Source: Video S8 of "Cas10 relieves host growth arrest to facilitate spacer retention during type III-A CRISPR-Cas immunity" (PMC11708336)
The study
The authors infect Staphylococcus aureus RN4220 carrying a plasmid-borne S. epidermidis type III-A CRISPR-Cas system with phage, and test how the target's position in the phage genome and two nucleases, Cas10 (ssDNase) and Csm6 (non-specific RNase), affect the outcome for cells.

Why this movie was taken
It is one of a set comparing spacers and nuclease mutants. These cells carry cas10HD, which abolishes Cas10 nuclease activity; Csm6 is intact. Their spacer, spc36, targets the gp36 transcript, in the downstream part of the early-expressed region. The phage, ΦNM4γ4gfp, encodes GFP; green reports GFP expressed from the phage. Single panel: phase contrast (grey) with GFP overlaid, 100x, in a microfluidic chamber at 37°C. Cells received medium for 2 h, phage for 20 min, then medium again. Phase images every 2 min, GFP every 10 min. The printed label runs from 0 min pre-infection to 600 min post-infection, so the count restarts. Scale bar 10 µm. The paper does not name the dark squares.

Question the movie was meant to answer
After phage is added, what happens to cell division, cell integrity and green fluorescence over time, and do cells differ from one another?

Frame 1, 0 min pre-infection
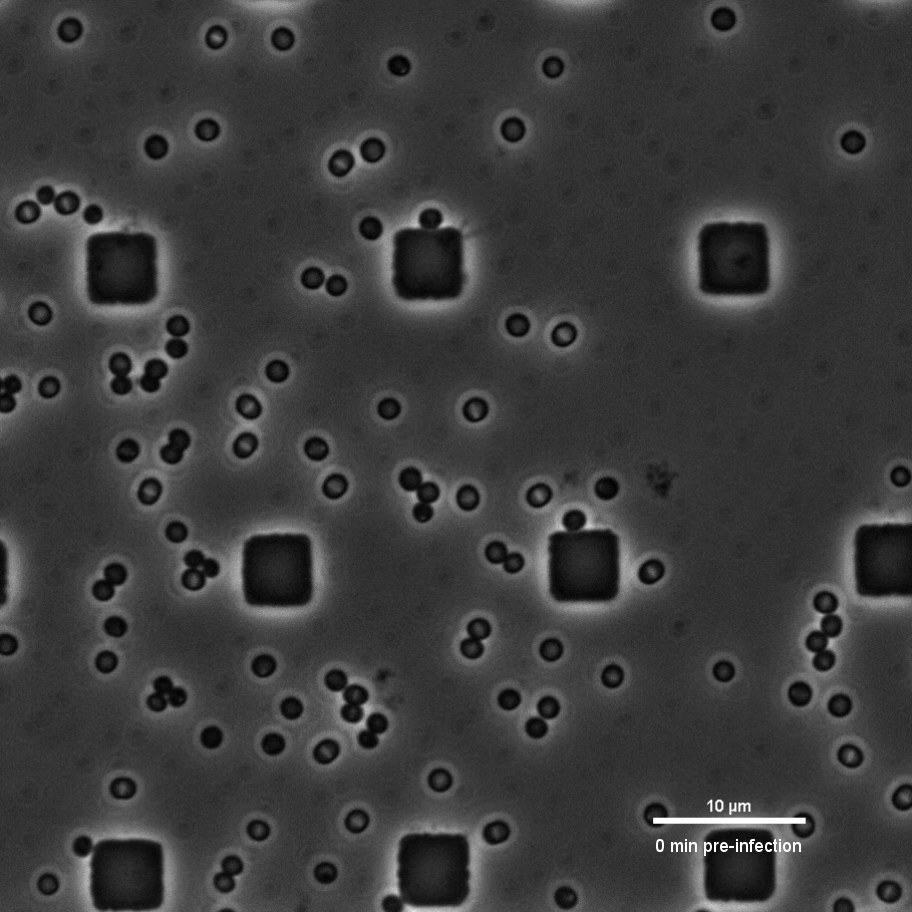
The system is a population of *Staphylococcus aureus* cocci whose defence against phage is triggered by transcription. In type III-A immunity, as known from other work, the Cas10-Csm complex uses its CRISPR RNA to recognise a complementary phage transcript. Binding normally switches on Cas10's DNase, which helps clear phage DNA, and its synthesis of cyclic oligoadenylates, which activate Csm6 to degrade phage and host RNA indiscriminately. Here the cas10HD mutation removes the DNase, so cells must rely largely on Csm6, which can stall the phage but probably also the host's own growth. Because spc36 targets a downstream early-region transcript, the phage may express other genes before the defence engages. The experiment asks whether such cells arrest, recover, lyse or make phage-encoded GFP, and whether all share one fate.

For now the cells are uninfected. They are intact and phase-dark, their dense cytoplasm still enclosed, and no GFP is visible, as expected without phage. Most sit singly, in pairs or in small clusters, the latter probably daughters still attached after division; some slightly oval cells may be nearing division. Open space leaves room for growth, but one frame cannot show its rate. The dark squares are probably chamber supports.

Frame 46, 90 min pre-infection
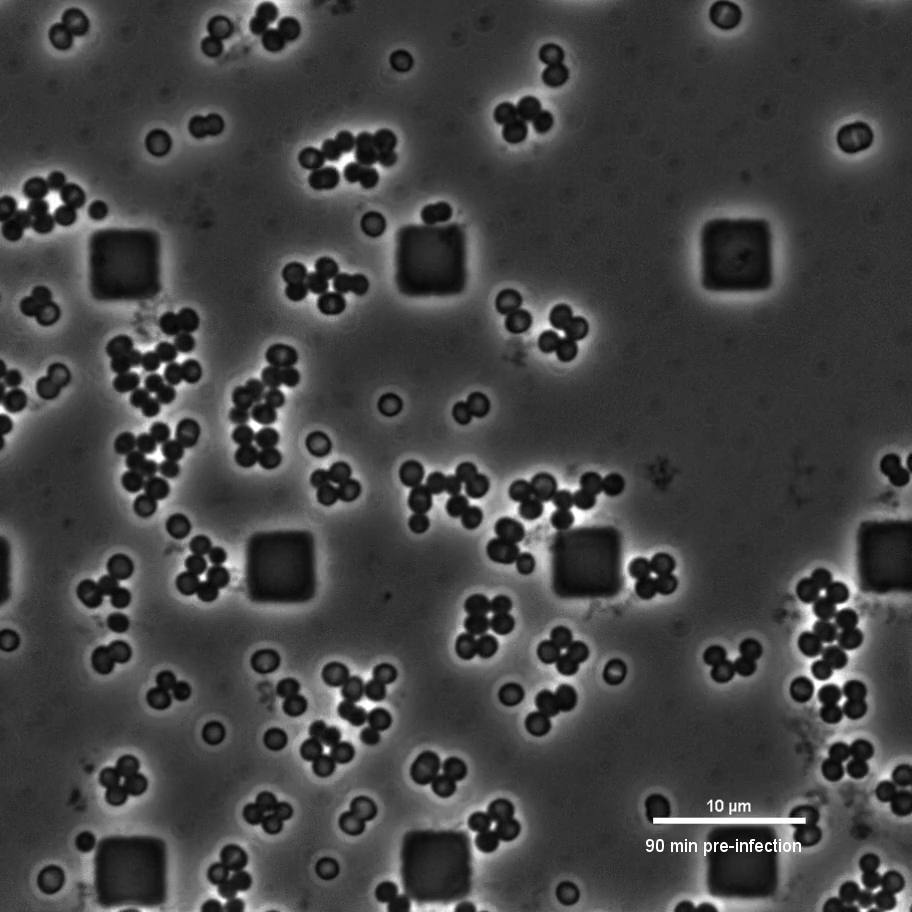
The staphylococci have left lag and are growing, but very unevenly, before any phage arrives. Many founders have become clusters of four to eight or more cells. Some split within the first 16 min, while one single cell became a pair by about 44 min and a tetrad by about 76 min, suggesting a generation time near 30 min in the fastest lineages. The whole population is slower: cell number takes roughly 80 min to double, because many founders divide late or not at all. Daughters stay attached and pack into squares and irregular clumps, as expected for *S. aureus*, in which each division plane is perpendicular to the last (PMC7427965) and daughters separate incompletely.

No lysis or GFP is evident, and the growth fits a CRISPR system that stays silent without its target transcript, with Csm6 probably unactivated. A minority of cells remain single and undivided, while others have only now enlarged or begun to pinch. They probably differ in lag or viability, so failure to divide after infection cannot automatically be blamed on Csm6.

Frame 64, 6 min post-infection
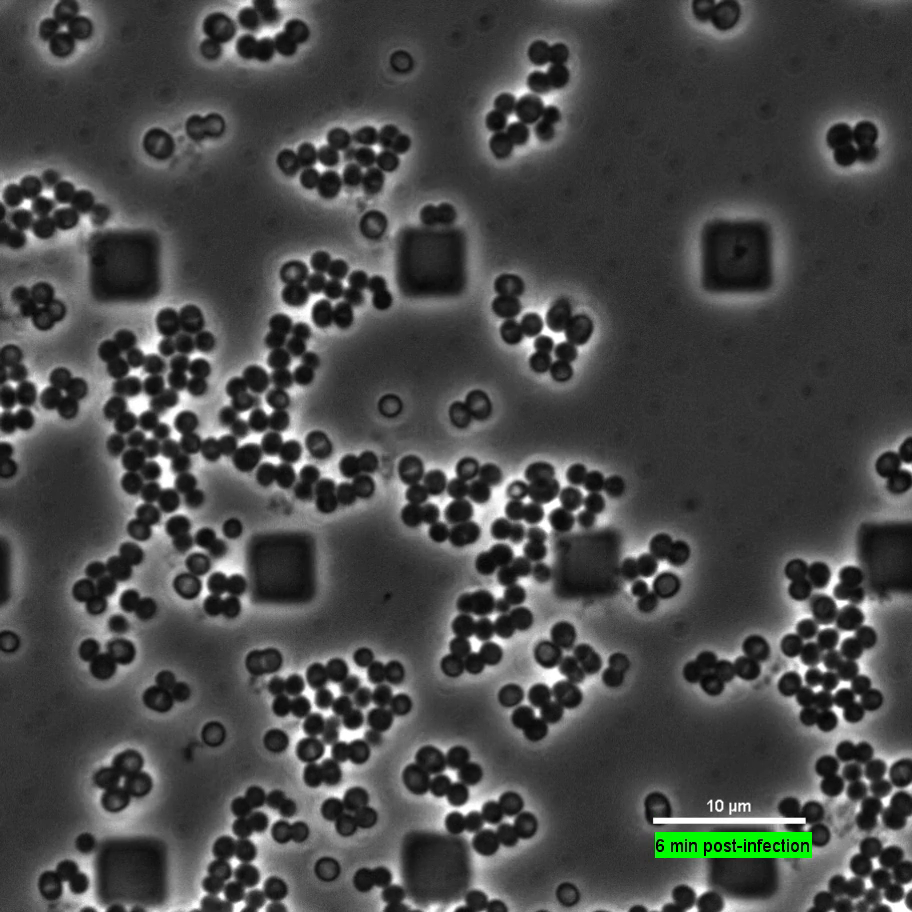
The population keeps growing up to the moment phage arrives, adding nearly half again to its number over these 36 min, less than one full round because many cells lag. The oval cell standing alone at the upper right shows a fast lineage: it is a pair within 12 min, both daughters then form septa, and the four cells become distinct between about 0 and 8 min post-infection, as phage arrives. This supports a generation time near 30 min in the fastest lineages. Expanding neighbouring clusters now touch, so any phage released later would probably find new hosts close by.

Six minutes into phage exposure, the cocci show no clear arrest, lysis or GFP. Phage are probably only adsorbing and injecting DNA, with little spc36 target transcript yet available to activate Csm6. The lack of GFP says little, because fluorescence is sampled every 10 min and the protein must also be made and mature.

Several single cells and one pair still have not divided, and a few clustered cells turned paler before phage arrived. These differences therefore predate infection; the paling may reflect focus or cell condition.

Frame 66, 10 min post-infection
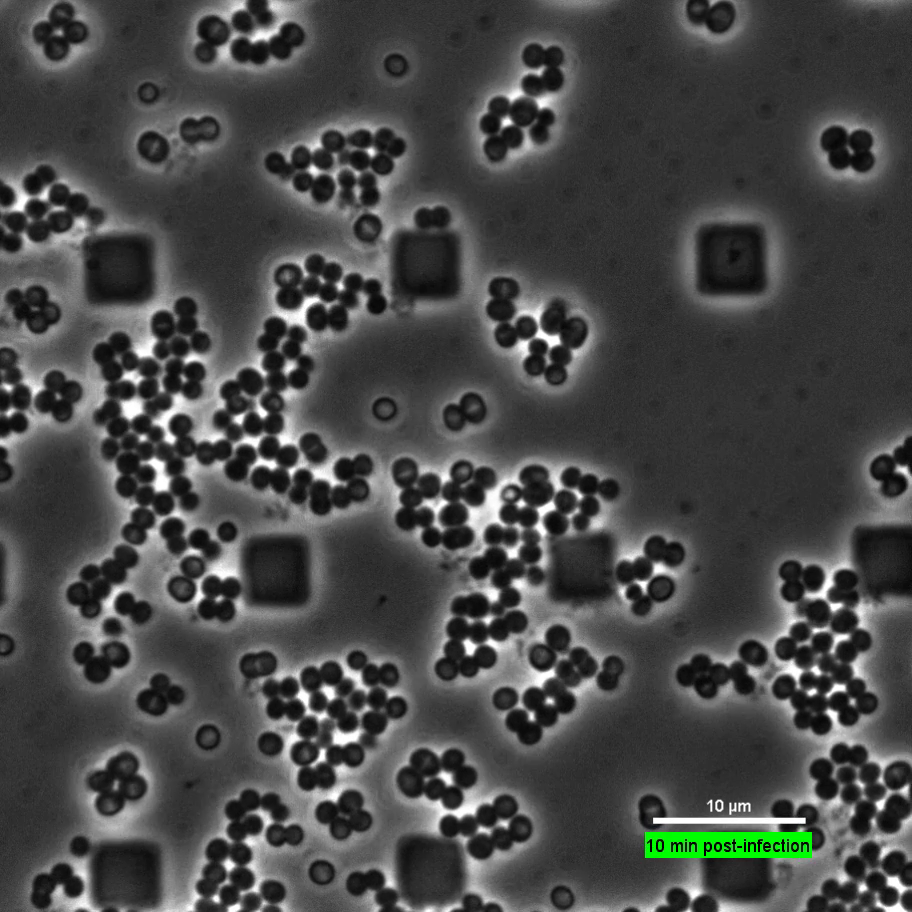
The cocci remain in the hidden, early phase of infection, and the population shows no clear response over these 4 min. Phage is still flowing in, so adsorption and DNA injection are probably continuing and out of step from cell to cell. In the earliest-infected cells, transcription may be only now reaching the downstream gp36 region, the point at which Cas10-Csm could sense its target and activate Csm6. None of this is visible in phase contrast.

Cells stay dark and intact, no GFP is evident, and the few pale cells within clusters were already pale. Four minutes is a small part of the roughly 30-min generation time, so the lack of obvious new divisions cannot be read as Csm6-induced arrest. Some cells at cluster edges shift apart, probably because flow or growth loosens incompletely separated daughters. A lone coccus newly present above an isolated pair probably drifted in, so later cell counts will not reflect division alone.

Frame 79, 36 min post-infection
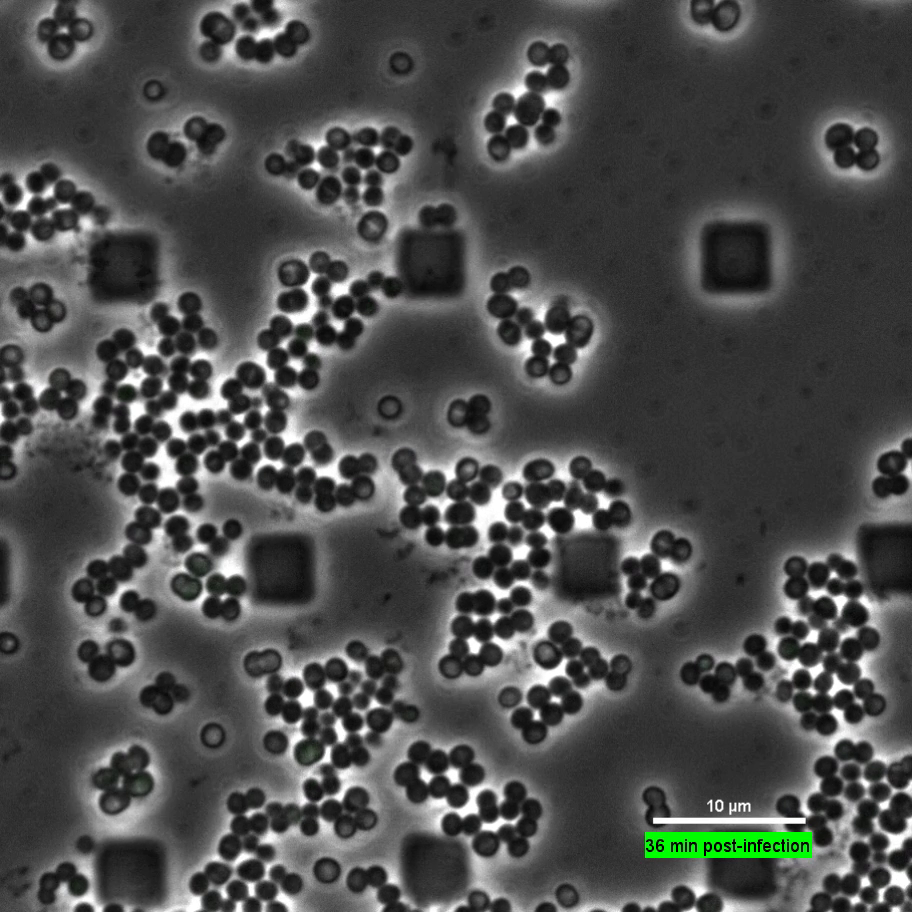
Division stops across nearly the whole population before any phage-encoded protein can be seen. Cell number still rises for the first 12 min or so of phage exposure, then stays almost level to 36 min, and large clusters stall along with small ones; tetrads remain tetrads. Csm6 cutting host RNA is the likeliest cause: target-induced Csm6 arrests *S. aureus* that lacks Cas10's DNase in other work (PMC7101355). Phage takeover and the change of medium could contribute. A few exceptions still divide, such as an isolated pair that gains a cell.

GFP, absent at 28 min, becomes faintly visible at the 30-min sample in about one cell in fifty, including two swollen cocci beside a pillar and one at a cluster's lower edge. Phage DNA has therefore entered and been expressed there, though GFP alone does not show that immunity has failed. Dark cells may be uninfected or suppressing expression below what the display shows, and because they have stopped dividing too, darkness does not mean they escaped infection. Some GFP-positive cells were already pale at 10 min, so paleness did not necessarily mean they were inactive. No lysis is clear, so the stalled cells keep their envelopes intact.

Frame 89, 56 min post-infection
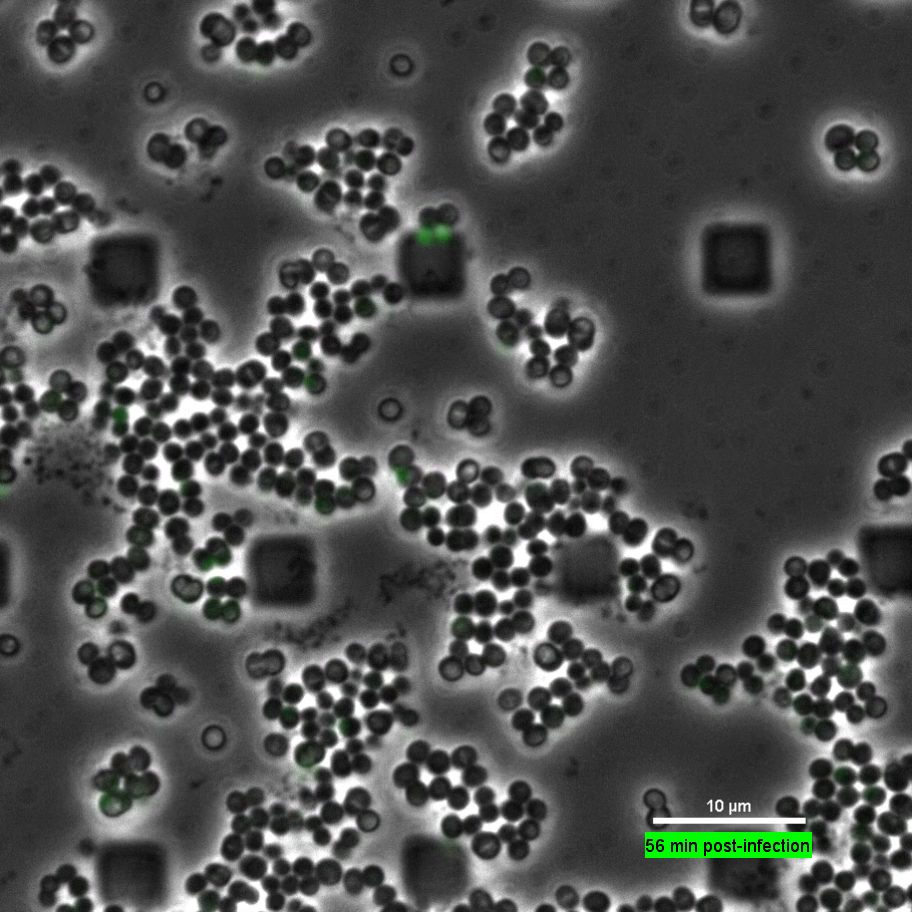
Phage gene expression is reaching more of the staphylococci, while division has nearly stopped throughout the population. Cell number hardly changes over these 20 min, in GFP-negative clusters as much as in positive ones. GFP spreads from a few cells to roughly a fifth of them by 50 min, mostly faintly. The pair above a pillar goes from no visible GFP at 36 min to weak at 40 and bright at 50, so transcripts are still being made and translated there. Neighbours remain dark, probably reflecting different infection times, phage doses or strengths of immunity. GFP lying beside cells at 52 and 56 min is the 50-min image misaligned with newer phase images, not leakage.

The isolated tetrad at the upper right, formed as phage arrived, still has four cells, almost two fast generation times later, and has become steadily paler since about 20 min. The paling suggests less dense cytoplasm, perhaps from RNA loss or swelling. Such a shared halt strengthens the case for arrest, most simply by Csm6 degrading host RNA, though phage takeover remains possible. No cell clearly bursts; the granular material gathering between clusters could be lysis debris from elsewhere, but its source is not visible.

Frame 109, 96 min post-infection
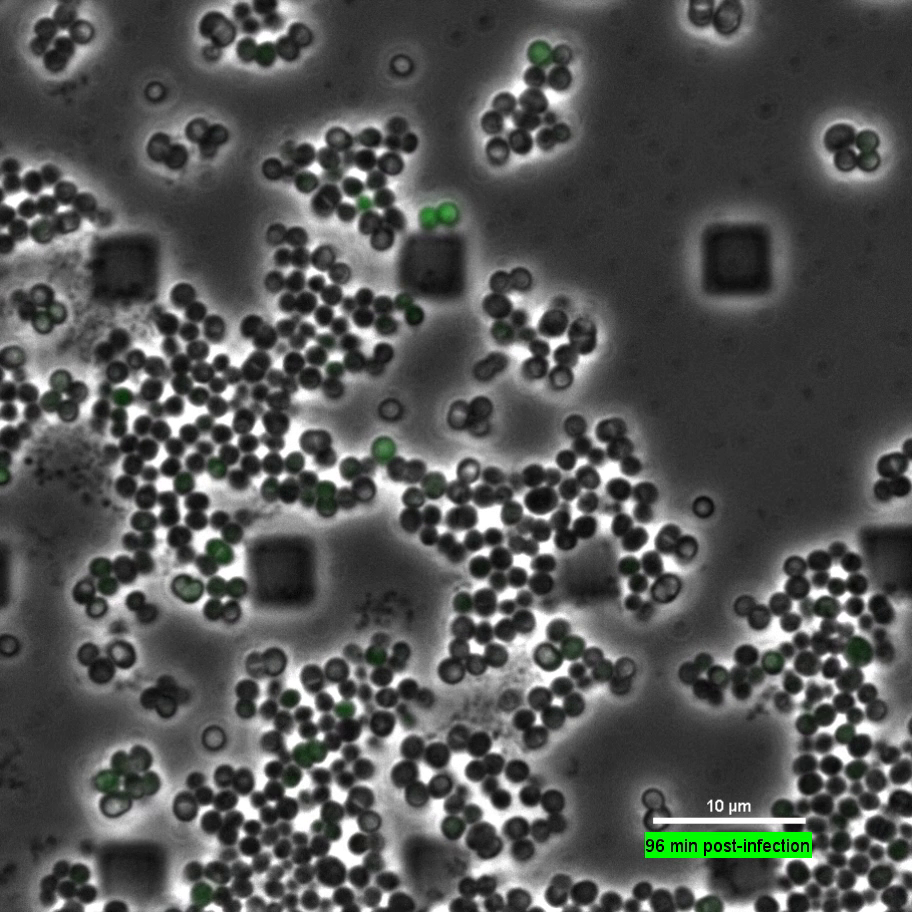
The arrested population begins to recover, and phage expression is held in check and starts to fall. After standing almost still for about an hour, cell number rises again from about 70-75 min, by roughly a tenth by 96 min. Large, mostly GFP-negative clusters lead, notably at the lower left and right, adding cells and filling their gaps. These same clusters were stalled earlier, so most of their cells were probably infected or reacting to phage and have resumed division, rather than never having met it; some drift in.

Other cells stay arrested. The upper-right tetrad still has four cells, and the GFP-positive pair above its pillar has stayed two intact cells, with little change in brightness since 62 min. That plateau fits Csm6 limiting new RNA and protein, while stable GFP persists and phage DNA probably remains without Cas10's DNase; ordinary phage-driven shutdown is also possible.

The share of cells showing GFP peaks near 60 min at about a quarter, mostly faint, and then declines, through fading as well as division of dark cells, although a few become newly positive. No bright cell clearly bursts. Granular debris collects between clusters, and one pale cell beside it fades gradually, so limited lysis is possible.

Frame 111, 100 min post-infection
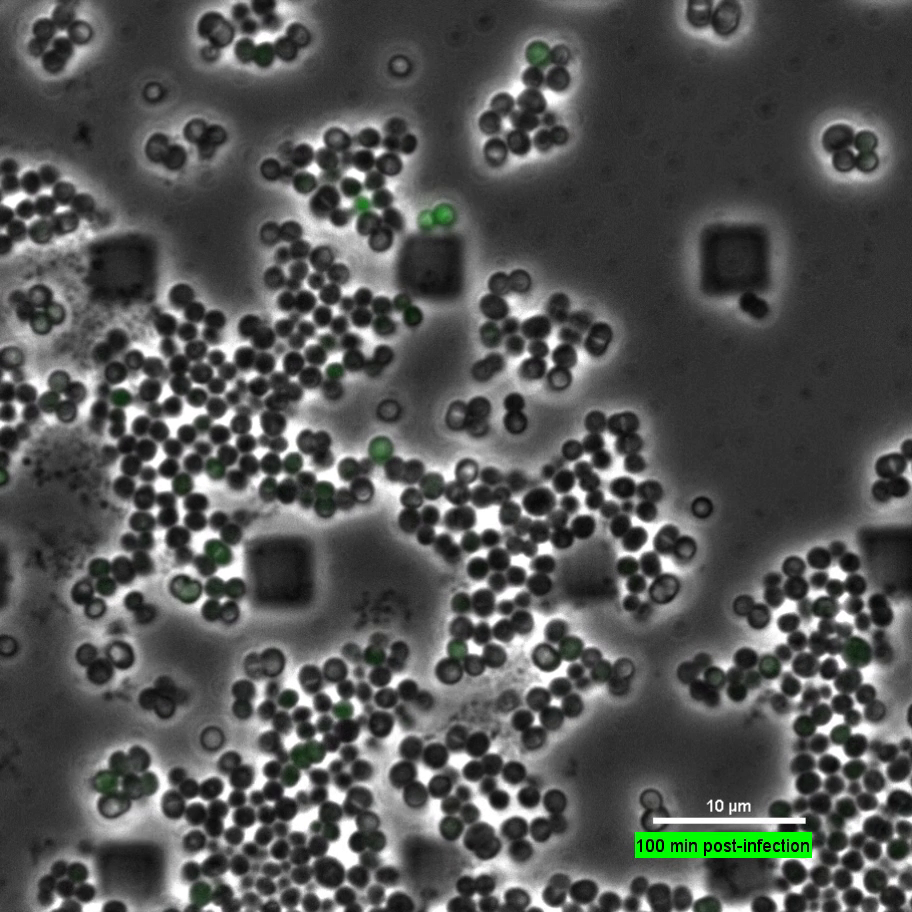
Phage expression still turns on in individual cocci while one GFP-positive cell appears to be failing. In the bright pair above the pillar, both cells are dark and intact in phase at 98 min, but by 100 min the left one has abruptly turned pale and irregular while its neighbour keeps its shape. Sudden loss of phase density in one sister is more than dimming: it suggests cytoplasm escaping at the onset of lysis, though a single frame cannot settle it.

One coccus at the lower edge of the central cluster, at most faint for GFP at 96 min, is now distinctly positive, and another in the cluster near that pillar has brightened. Such late onset probably reflects delayed infection or slow accumulation of GFP under partial Csm6 restraint; phage released by unseen lysis is also possible. These are exceptions, since the share of GFP-positive cells is falling.

Most other GFP-positive cells stay intact. The upper-right tetrad remains four cells, consistent with continuing arrest, though four minutes adds little. Two dense, GFP-negative pairs appear in open space, one against a pillar. They almost certainly drifted in, showing that detached cells still mix between clusters.

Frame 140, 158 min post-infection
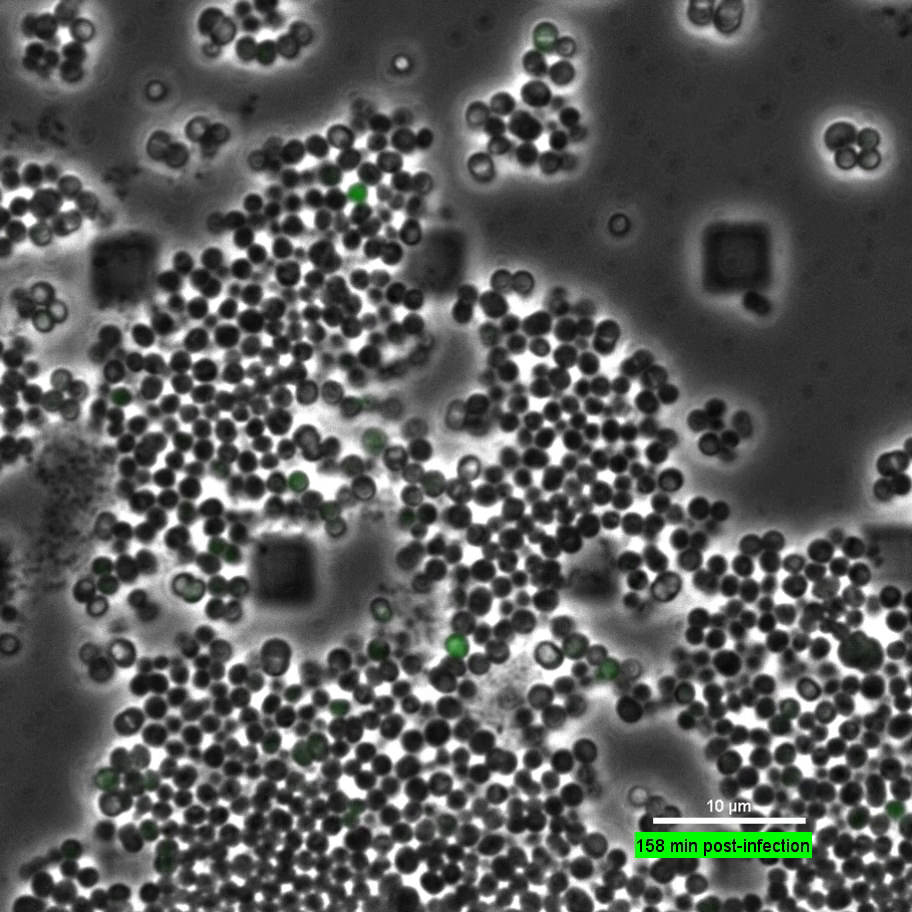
Most lineages now outgrow the arrested minority, while a GFP-positive pair lyses. In the pair above its pillar, the left cell loses its outline by about 102 min and the right by 104 min. GFP seen there until 108 min is only the 100-min image; by 110 min it is gone, and two small dark remnants sit in the cells' places and persist. Remnants left in place show lysis, not detachment, so Csm6 did not save these cells; phage release is probable but unseen.

Elsewhere dark clusters divide repeatedly, fill their gaps and merge, with the right-hand cluster reaching the central mass. Csm6 activity should ease once target RNA and its cyclic activator are gone. The upper-right tetrad still has four pale cells, and its weak GFP has roughly halved. Single bright cocci in the upper cluster and at the central cluster's lower edge stay undivided.

A GFP-positive coccus in the right-hand cluster swells to several times its neighbours' area, then becomes lobed from about 146 min while its GFP fades. It was evidently expressing phage genes, yet it has kept growing and is beginning to divide. Fading elsewhere suggests little new GFP synthesis, with dilution, bleaching or focus contributing. Late expression still occurs: a coccus in the central cluster brightens gradually from about 120 min.

